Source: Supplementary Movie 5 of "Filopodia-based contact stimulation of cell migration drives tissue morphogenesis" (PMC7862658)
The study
The authors culture developing Drosophila pupal testes outside the animal and film the young muscle cells (nascent myotubes) on the testis surface. They use drugs, RNAi and laser ablation to test what the actin machinery and cell contacts do in these cells.

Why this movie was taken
It is a drug experiment. A testis from a pupa 33 h after puparium formation was treated with CK666 (100 µM), an inhibitor of the Arp2/3 complex, which nucleates branched actin; DMSO-treated testes are the controls in the study and are not in this movie. The muscle driver mef2-Gal4 expresses both markers. Left panel: LifeAct-EGFP, which labels F-actin. Right panel: mCD8-RFP, a membrane marker excluded from nuclei, same field and time. Both are shown in grey. Spinning disc imaging, a z-stack every 5 min; the printed clock runs from 0 to 420 min over 85 frames. The scale bar has no printed value; it is probably 50 µm, as in the matching figure.

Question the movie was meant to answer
How do the shape, protrusions, arrangement and position of the myotubes behave over 7 h with the Arp2/3 inhibitor present?

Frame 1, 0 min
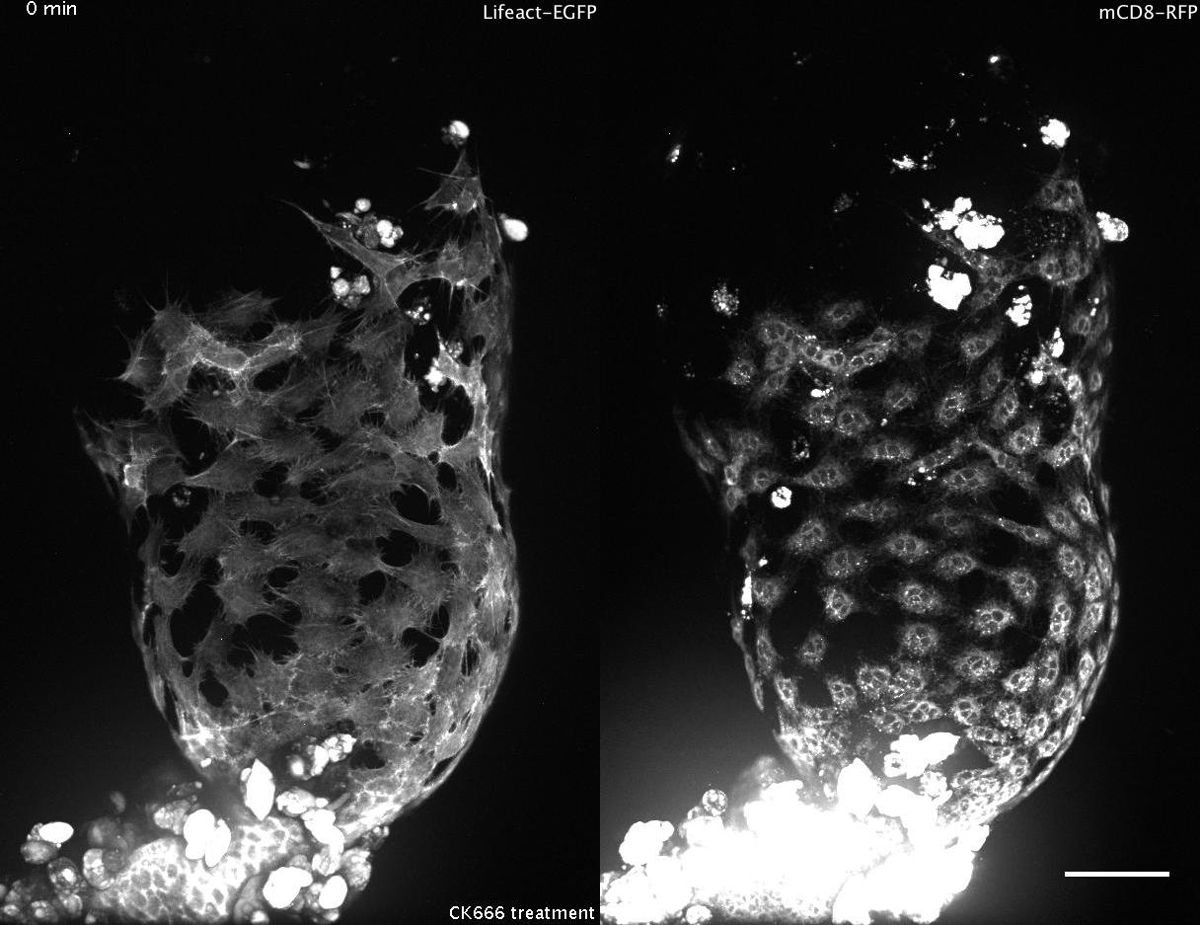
The system is a muscle sheet being built by migration. In other work, myoblasts fuse into small nascent myotubes near the genital disc, then cross from the seminal vesicle onto the testis base and advance together toward the tip, beneath the pigment cells. The sheet later forms the muscle coat that helps shape the testis. The myotubes must extend protrusions, grip matrix and keep touching neighbours, so that they spread without scattering.

CK666 tests how much of this depends on Arp2/3, which nucleates actin branches from existing filaments. Formins and other nucleators can still build unbranched filaments.

At the start, myotubes already cover much of the testis from its base, with a ragged front and a few cells ahead along one flank. Most are broad and flat, and mCD8-RFP outlines dark nuclei, often two or more per cell, as expected after fusion. LifeAct shows fine, filopodia-like spikes at the front and around gaps within the sheet, without an obvious broad lamellipodium. Cells near the base are packed more closely, with F-actin-rich borders. Spikes and contacts are therefore present at clock zero, but the time since drug addition is not given, so this frame alone cannot show what CK666 has changed.

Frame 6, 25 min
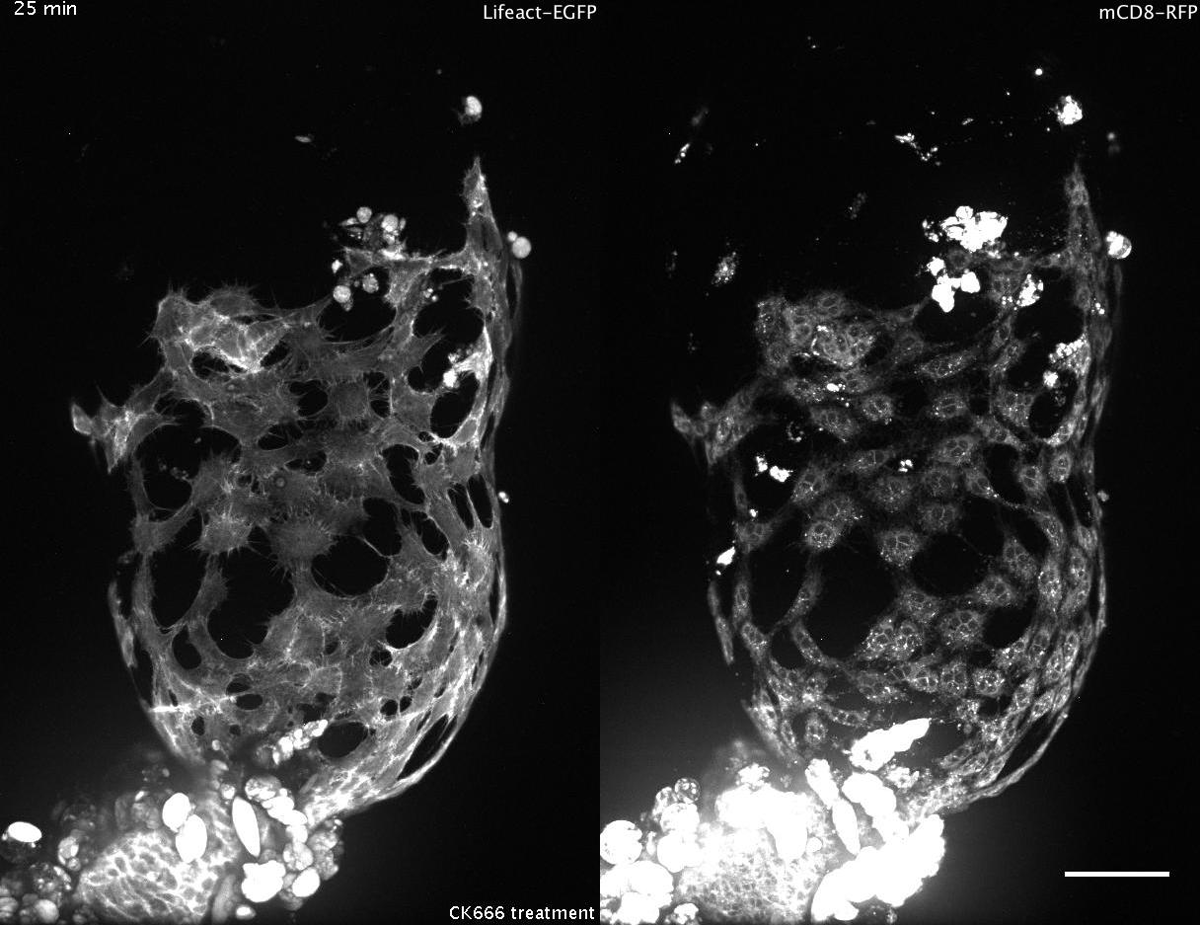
The myotubes are pulling together, and the sheet is opening into a net. Within 5–10 min, gaps in the basal half begin to widen, and by 25 min several have become large, rounded holes with smooth, inward-curving borders. Some cells between holes have narrowed into strands, while others have gathered into clumps where mCD8-RFP shows nuclei closer together. That looks like crowding and does not show new fusion.

Rounded holes crossed by taut-looking bridges suggest that the cells are under tension and still attached to one another. Probably CK666 weakens the branched actin that keeps them spread, leaving actomyosin contraction less opposed, though myosin is not labelled and culture stress could contribute.

Fine LifeAct spikes persist around cells and into the holes, so filopodia-like actin remains. The broad front barely advances; its cells compact, and the side-reaching cell near the leading flank draws in its long protrusion.

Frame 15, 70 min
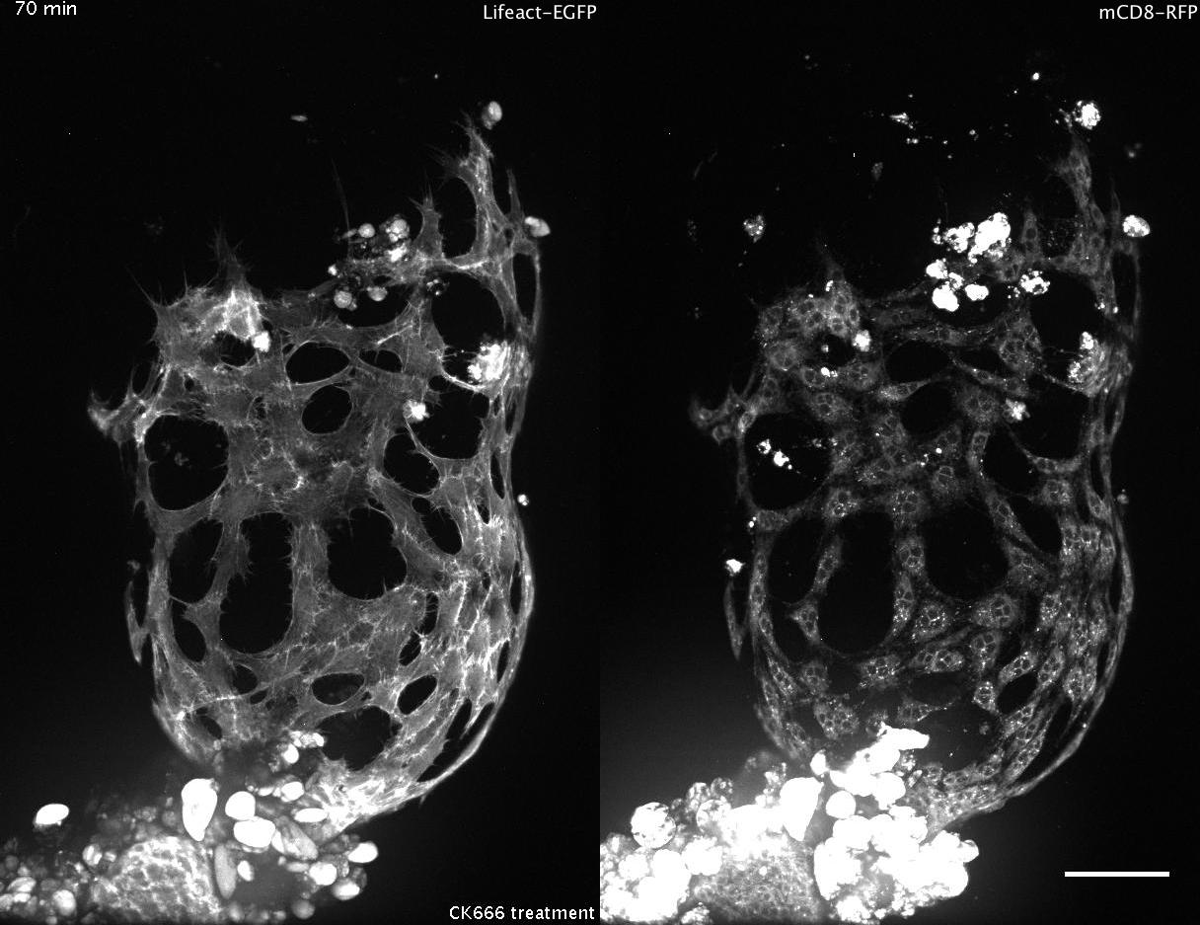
The myotubes are still contracting into a net, and the opening now reaches the tip-ward half, where small gaps widen into round holes, most clearly from about 50 min. Behind them, two large basal holes lengthen along the base-to-tip axis, leaving multinucleate cells drawn into narrow columns. The spiky, partly separate cells in the middle press together into a hub. One of these cells trails a pointed tail into a hole at 40–50 min, then lies along a neighbouring strand by 55–60 min, so cells still rearrange and bind neighbours.

The sheet holds together: LifeAct stays bright and jagged where cells meet, consistent with persisting contacts. Rounded rims and straight columns again suggest tension, and probably cells lacking branched actin cannot spread back into the gaps.

Motility is not abolished. Cells on the leading flank push out spiky points and edge toward the tip, splaying around a new hole, while the broad front mostly stays put apart from a spiky peak. Filopodia-like actin evidently supports protrusion, but not closure of the sheet.

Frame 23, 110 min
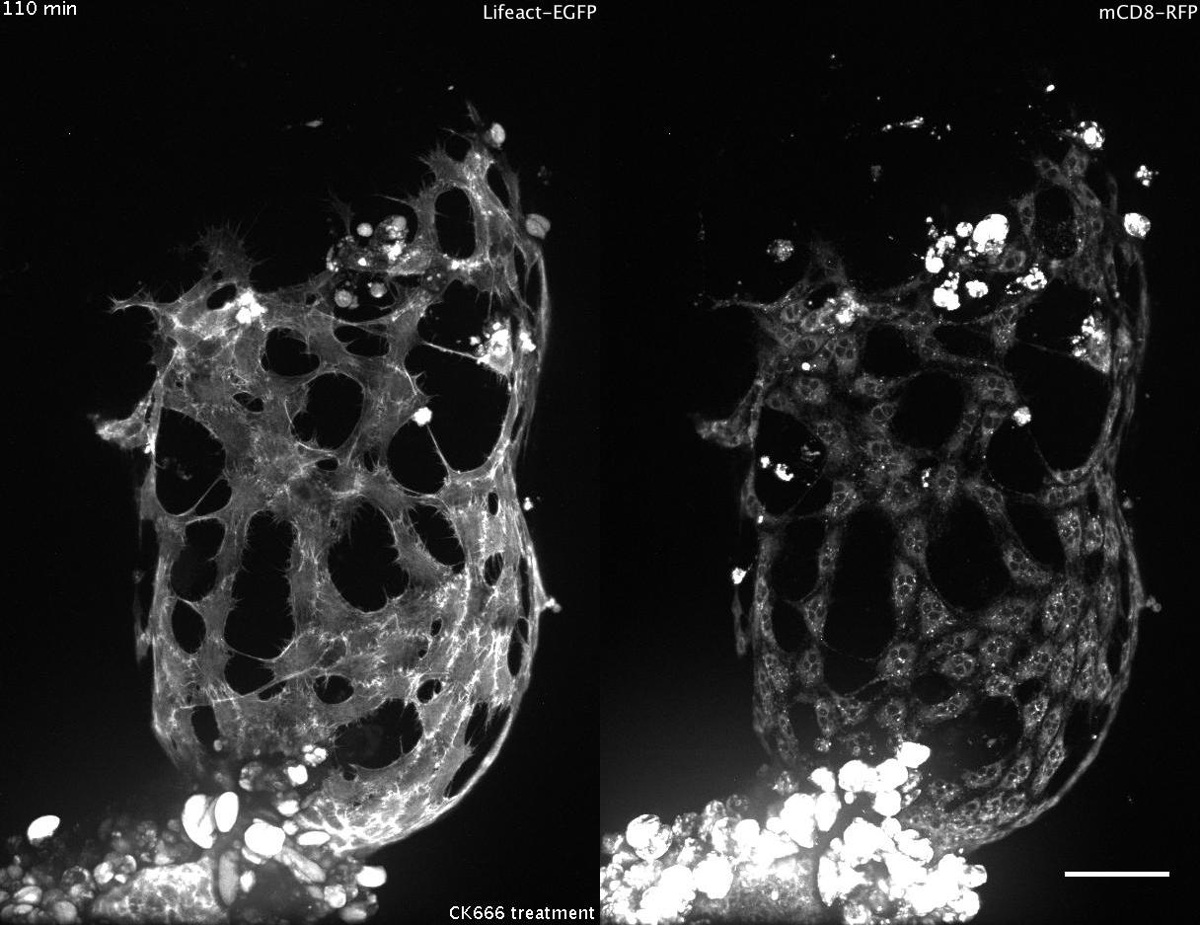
The myotubes now sort into two behaviours: the sheet keeps opening toward the tip and at the base, while some gaps in the crowded basal flank shrink. In the tip-ward half, the central hole more than doubles in area, and cells beside the leading flank draw apart until only thin LifeAct-rich threads span a large opening. These threads could be stretched cell processes, so contact outlasts the broad cell bodies between holes.

Near the base, the two long holes persist, and one extends basally beneath a slender bridge, while another gap close to the testis base enlarges into a rounded hole. Among the packed cells on the basal part of the leading flank, an oval gap narrows to a small opening as spiky neighbours close in. This qualifies my previous note: cells in CK666 can reduce some gaps, probably where packed neighbours are near enough for spikes to reach across, but small size alone does not ensure closing, because the central hole also began small.

The front remains active without advancing as a sheet. Its peak broadens into a fan of spikes and a corner cell reaches sideways, while the leading flank's tapered tip becomes shorter and blunter.

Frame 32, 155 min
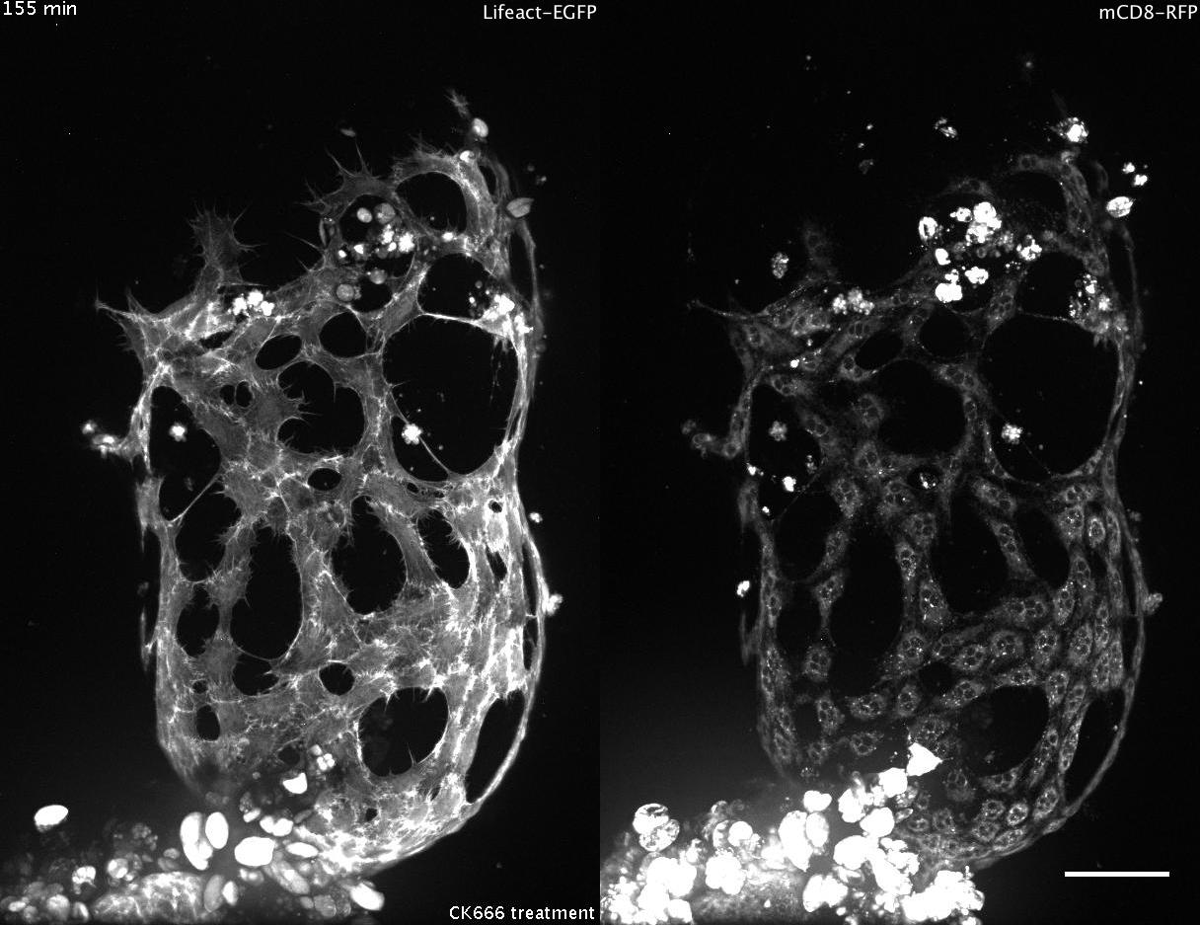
The myotube net is still opening, mainly near the front and base, while its middle is nearly steady. The hole beside the leading flank grows by about half and becomes rounder as its rim cells thin into curved strands; the central hole and the rounded hole near the base also grow by about half. A slender strand bows away from the basal flank, consistent with continuing tension. The long mid-sheet holes keep roughly their size or shrink slightly, so pulling and attachment may be near balance there but not elsewhere.

Cells can still push forward locally: the peak on the broad front lengthens into a spiky column, and between it and the leading flank another fan of spikes becomes prominent from about 140 min. This slightly qualifies "without advancing": small groups gain ground, but the sheet does not follow. A spiky cell also juts into the central hole without crossing it.

In the hub and basal block, jagged LifeAct borders sharpen while mCD8-RFP still shows separate multinucleate cells, suggesting closer contact rather than general fusion.

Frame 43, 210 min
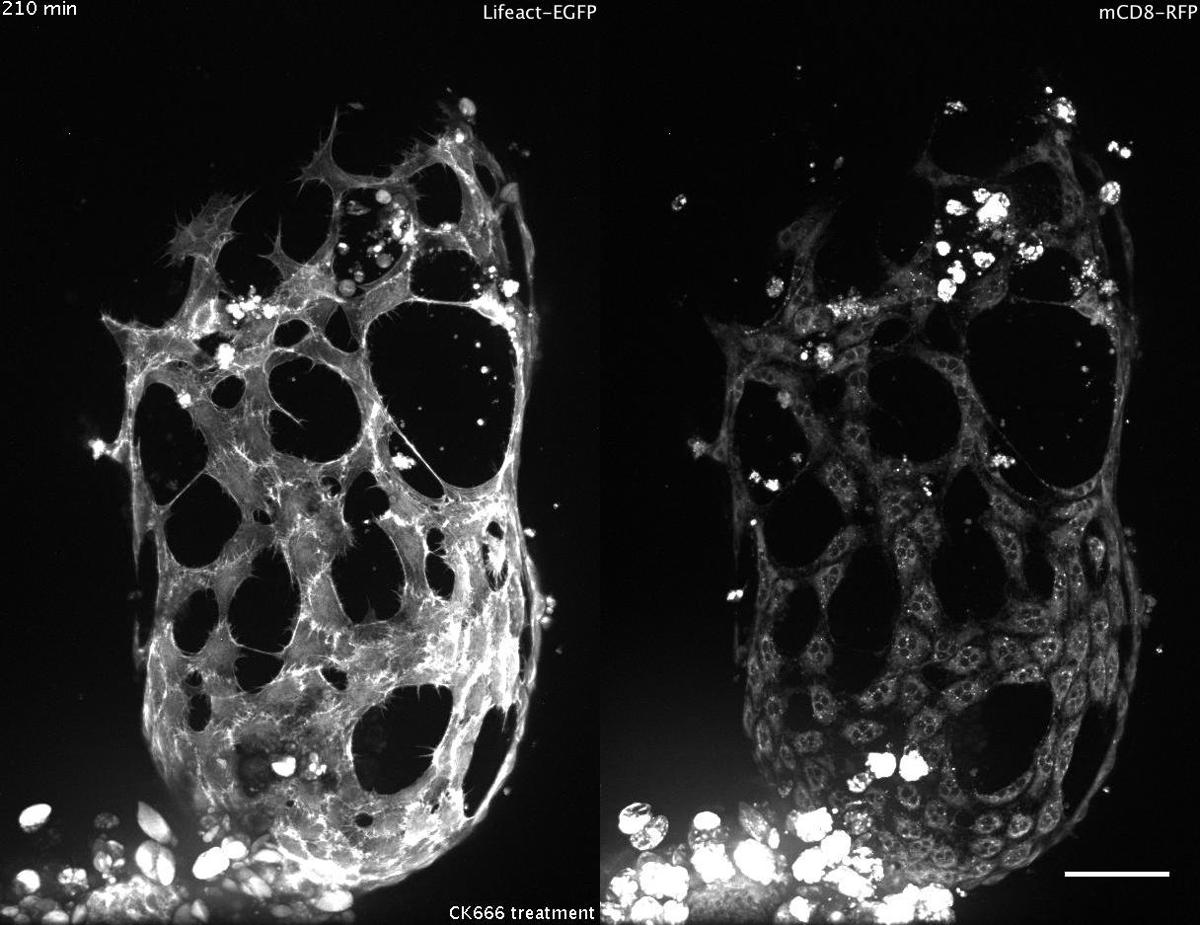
The myotube sheet is still opening, though less quickly toward the end of this interval, and its cells keep exchanging connections rather than spreading. The hole beside the leading flank grows by nearly another third, and the central and largest basal holes also enlarge clearly. Between the hub and the basal flank, a round hole opens by about 175 min as one cell column loses its broad join with the hub, stays attached to the flank and leaves a spiky free end. This opening runs into the long mid-sheet hole beside it; spikes from hub and column reach toward each other, but at most a fine process spans the gap. Beside the large flank hole, a straight thread grows prominent and cuts the corner, apparently a taut cell process under load.

The spiky cell in the central hole draws back, leaving one fine process, and the hole becomes rounder; an extended spike evidently does not secure the cell body's advance. By contrast, the slit beside the free column narrows and spikes divide it, and the longest mid-sheet hole shrinks by about a quarter, so opening and closing proceed side by side.

Front cells still reach tipward, but as fans on narrowing stalks with new arches behind them. Probably unbranched actin supports reaching, while too little Arp2/3 activity leaves the space between unfilled.

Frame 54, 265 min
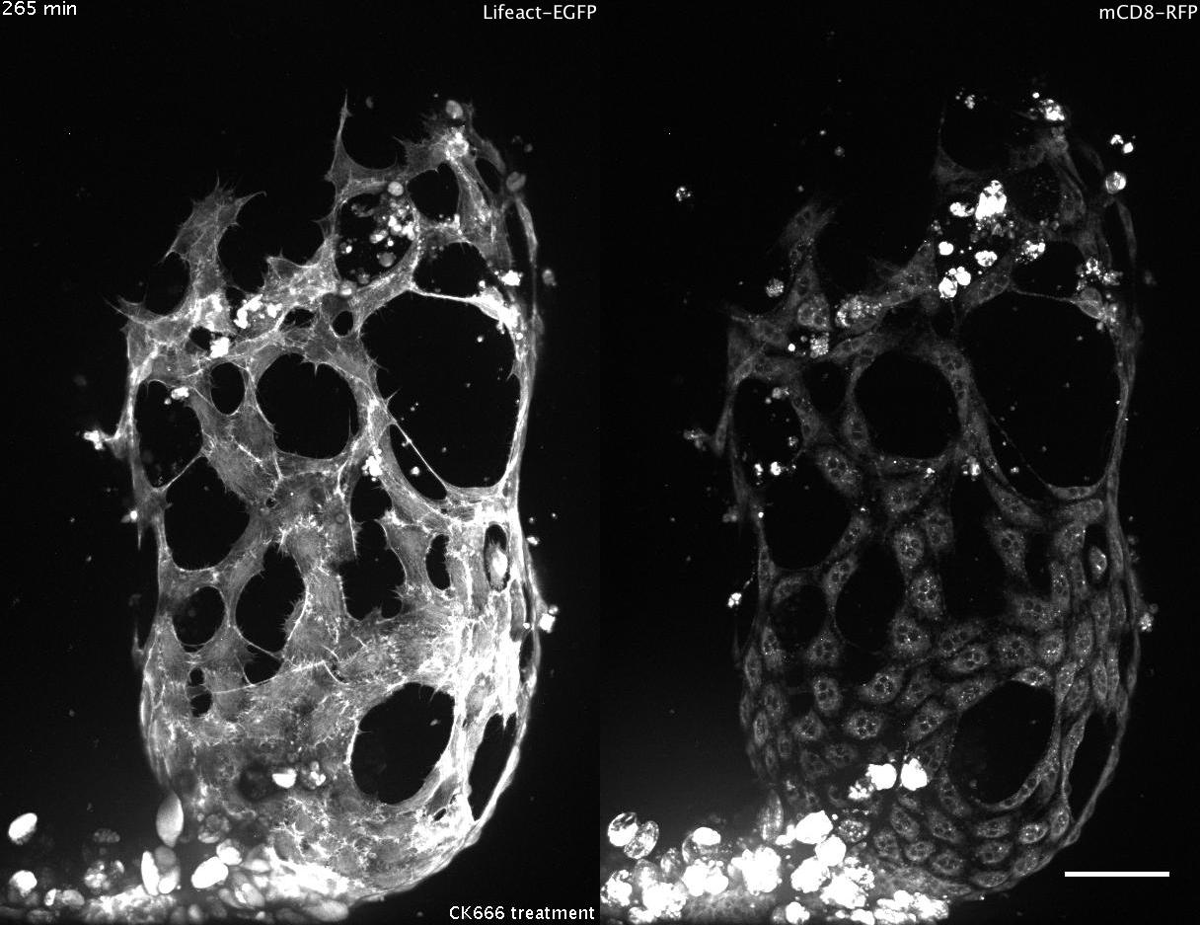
The myotubes now mostly hold the net while resealing small gaps near the base. The basal block becomes more continuous: several small openings close, the little gap under the thread at its tipward edge shrinks, and mCD8-RFP still outlines separate, multinucleate cells. This supports the earlier idea that Arp2/3-inhibited cells can close gaps when neighbours are close enough for their spikes to meet. The large flank hole has almost stopped growing, and the largest basal hole enlarges only slowly, keeping a smooth rim consistent with tension coming close to balance with attachment.

Contacts are not readily rebuilt. Spikes from the hub and from the column's free end nearly meet at about 230–235 min, but no lasting join forms, and the opening between them stays continuous with the long hole. On the leading flank, a gap opens around a single LifeAct-rich myotube, so one cell is losing contact even inside the packed block. In the central hole, the last fine process is withdrawn.

At the front, the columns gain little ground. The column on the broad front widens, and a flank cell extends a thin point tipward, but the spaces between them stay unfilled, so protrusion still fails to bring the sheet forward.

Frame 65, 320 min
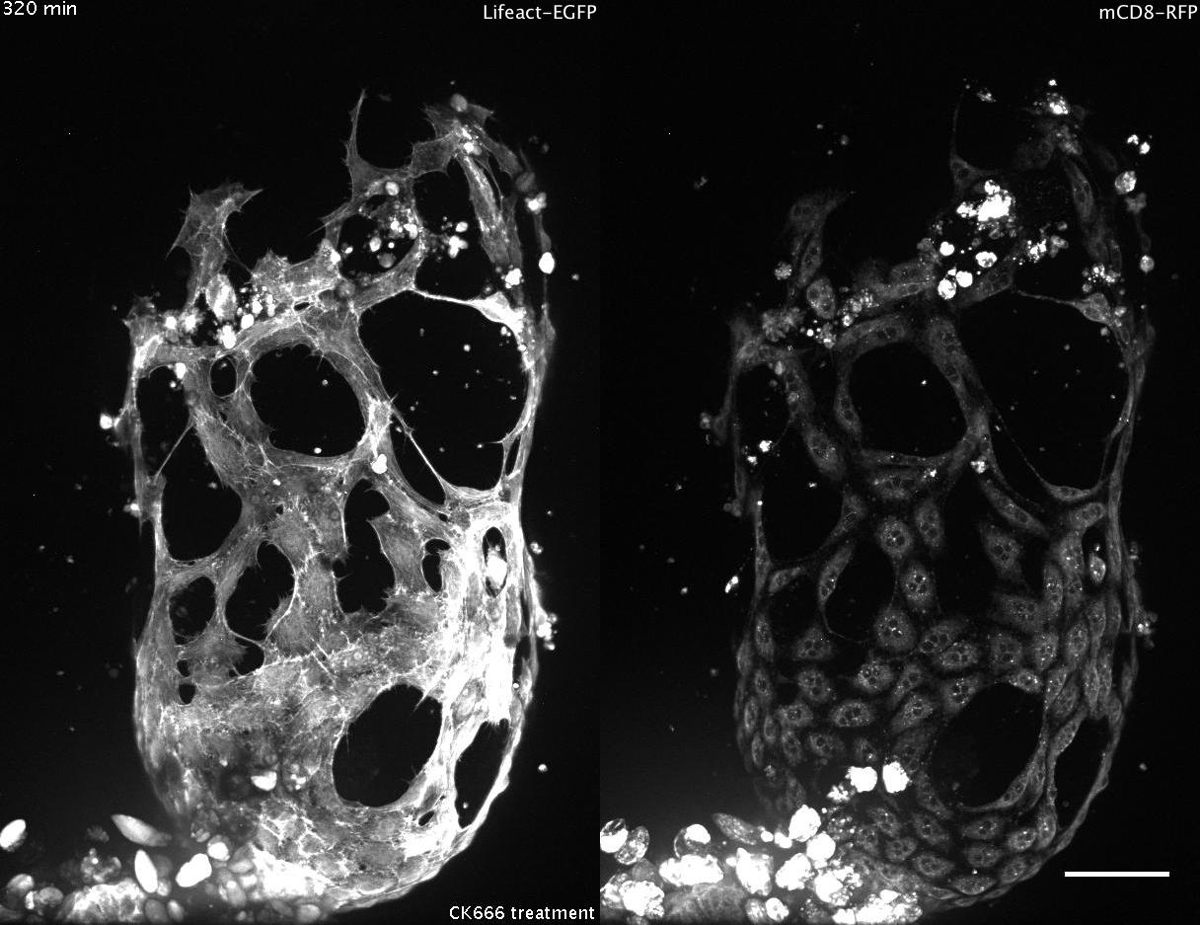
The myotubes keep the overall net, but close it in some places while a loaded bridge fails in another. Behind the front, one small opening disappears and another narrows to a slit as the rim cells join into a continuous band, and the small opening at the tipward corner of the central hole shrinks. The longest mid-sheet hole also shrinks a little as a spiky cell on its rim bulges into it, so closing is not confined to narrow gaps. On the leading flank, by contrast, the bridge between two openings is lost at about 280–295 min, leaving one larger hole beside an elongated cell.

The large flank and basal holes persist with little net change in size, consistent with tension balanced by attachment, while the central hole still widens by about a fifth. On the opposite flank, one strand is now a longer, straighter LifeAct-rich thread, so it is probably being stretched.

At the front, the column keeps its spiky, forked end but gains almost no ground, and the corner cell draws in its sideways spikes. mCD8-RFP still outlines separate cells in the hub and base, so sealing gaps here shows no sign of requiring widespread fusion.

